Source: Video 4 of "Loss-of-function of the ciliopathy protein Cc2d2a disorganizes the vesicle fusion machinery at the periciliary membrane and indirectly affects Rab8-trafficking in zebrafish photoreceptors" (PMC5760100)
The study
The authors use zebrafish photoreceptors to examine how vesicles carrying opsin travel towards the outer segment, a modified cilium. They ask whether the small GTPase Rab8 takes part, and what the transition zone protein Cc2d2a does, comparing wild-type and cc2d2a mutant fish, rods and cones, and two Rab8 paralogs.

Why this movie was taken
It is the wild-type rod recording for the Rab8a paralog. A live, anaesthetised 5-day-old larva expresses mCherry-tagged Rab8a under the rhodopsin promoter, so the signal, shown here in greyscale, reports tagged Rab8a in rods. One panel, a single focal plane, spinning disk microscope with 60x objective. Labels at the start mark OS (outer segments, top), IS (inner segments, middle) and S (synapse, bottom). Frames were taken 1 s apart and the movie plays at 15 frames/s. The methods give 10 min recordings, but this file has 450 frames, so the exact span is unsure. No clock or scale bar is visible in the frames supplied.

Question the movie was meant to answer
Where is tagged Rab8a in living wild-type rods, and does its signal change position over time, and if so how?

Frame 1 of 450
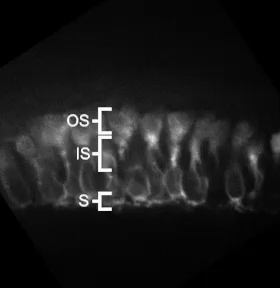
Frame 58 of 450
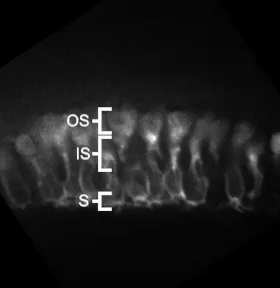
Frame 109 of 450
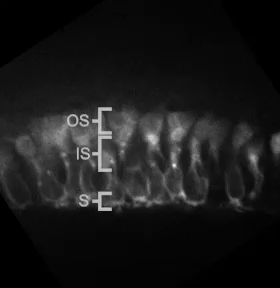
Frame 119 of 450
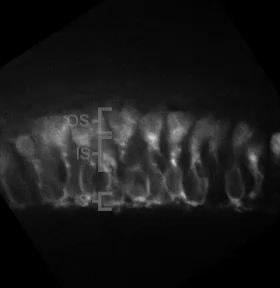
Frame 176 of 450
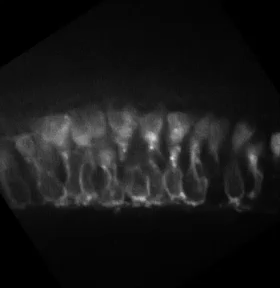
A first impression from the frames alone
A long-lived Rab8a patch resolves exchange only on its nuclear side. Seen: the patch lasts the whole recording while its outline changes from compact to lobed, slanted, column-like and chain-like. Beads join or leave at the nuclear side (for example around frames 103, 223, 291-300, 359-363 and 427-433). No discrete bead is resolved leaving toward the outer segment. Inference: it may be a hub that receives and returns carriers, with any onward step being diffuse, too small or stripped of Rab8a. The diffuse outer-segment signal could also hide small exits.

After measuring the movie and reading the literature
Rab8a patch shuffles beads without visible exits
In one rod photoreceptor a bright cluster of Rab8a lasts the whole recording while beads dip out of its nucleus-facing edge and come back; no bead was seen leaving on either side, and in a companion movie no Rab8a bead was seen beyond any of 10 marked cilium bases.

The exchange claim did not pass. In this rod no tracked bead passed from the patch to the inner segment below; the one apparent crossing belonged to the neighbouring rod. The test recovers bright added beads in 12 of 12 trials but dimmer ones in only 6-9 of 12, so dim exchange remains possible.

The patch itself is real. It was segmented in all 450 frames, with a stable centre. Its compact, slanted, column and chain shapes come from beads that separate at the nuclear edge and merge back. About a dozen tracks reach that edge and return.

The absence of apical exits also holds for this rod. No persistent spot appeared in the head above, against 45-71 tracks in the patch; added spots were recovered 30/30 at amplitude 20, far dimmer than the bright beads. The only apical track came from the neighbour. Heads of three other rods in this movie do give spot events. By eye these are flickering fixed bands, not apical runs, so the claim is kept to one rod.

S4 has no basal body marker, so the patch may lie at the ciliary base or some distance below it. S2 has the marker and gives the better test. There, 0 of 10 basal bodies had a persistent mobile Rab8a spot on the outer-segment side, 3 had spots within 2 pixels, and all 10 had spots basally. Added spots beyond the basal body were recovered 20/20 at amplitude 20, against a median of about 36 for real ones. Small or Rab8-free steps are untested.

The likeliest account, which is inferred, is a conglomerate of Rab8a-coated vesicles or tubules, as seen in Fig 4. It may be enlarged by over-expression, since S9 Fig shows accumulations in a subset of rods. No visible vesicle is expected inside the outer segment, because carriers are held to fuse at the ciliary base. Whether the patch is a hub with onward flow cannot be told: intensity is too noisy to reveal one bead entering or leaving, and there is no photobleaching, cargo or free-mCherry control.

The paper already reports inner-segment shuffling, puncta that approach the basal body, one that disappears there, and no clear outer-segment signal. Fixed-tissue papers differ on outer-segment Rab8: weak in one, puncta in another. What is left as new is small: one patch followed through, and the count either side of the basal body.

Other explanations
1. Docking hub that receives and returns carriers (about 15% as a specific claim). For: S2 legend notes a punctum that approaches the basal body and disappears; 3/10 basal bodies have spots within 2 px. Against: 0 tracks link the patch to the inner segment below; dim links may be missed. Flow untested.
2. Over-expression cluster (about 35%, compatible with the best account). For: S9 Fig reports variable vesiculo-tubular accumulation in a subset of expressing photoreceptors. Against: anti-Rab8 shows similar inner-segment puncta without the transgene. No expression series to decide.
3. Thick cytoplasm only (about 5%). Against: discrete bright beads move within it. No free-mCherry control, so a diffuse part is likely not excluded.
4. Focus, drift, clipping or compression as the whole cause (about 3%). Against: jitter 0.09 px, no splices. Clipping may hide detail in the brightest pixels.
5. Dim, small or Rab8-free exits: cannot be excluded (limits about 15-20 grey levels apically).

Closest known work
PMC5760100 (opened in passages; nearest): same shuffling, approach to the basal body, conglomerates, no clear outer-segment signal. Left over: following one patch, and counting spots either side of the basal body.
PMC3555742 (opened, abstract, same subject): says Rab8 puncta move toward several destinations including the outer segment and synapse; differs from our lack of spots beyond the basal body only if "toward" means into it.
PMC11828469 (opened in passages, Xenopus rods): carriers bud in the myoid, cross the ellipsoid, fuse at the ciliary base; the passages concern Rabin8.
PMC5715152 (opened in passages): Rab8 mainly at zebrafish ciliary base, weak in outer segments; fixed tissue.
PMC4617701 (opened in passages): endogenous Rab8a puncta also in outer segments, which goes against a strict boundary.
PMC4987053 (title and abstract opening only): Rab8a dispensable for rhodopsin transport in mouse.

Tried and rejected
- Rejected: the listed events as exchange with the cell; 0 crossings in this rod.
- Withdrawn from my first version: constant intensity as evidence of a closed cluster; one bead is only 1-2 SD of the sum. Also the one crossing and one apical track of a check, both in the neighbour, and the count of about 14 apical S2 events, replaced by per-basal-body counts.
- Rejected: drift, bleaching or splices.
- Rejected: that no head in the movie shows spot events; some do.
- Limited: basal body position could not be transferred to S4; some S2 basal body hits are weak.
- Two scripts gave no output; replaced by checks.

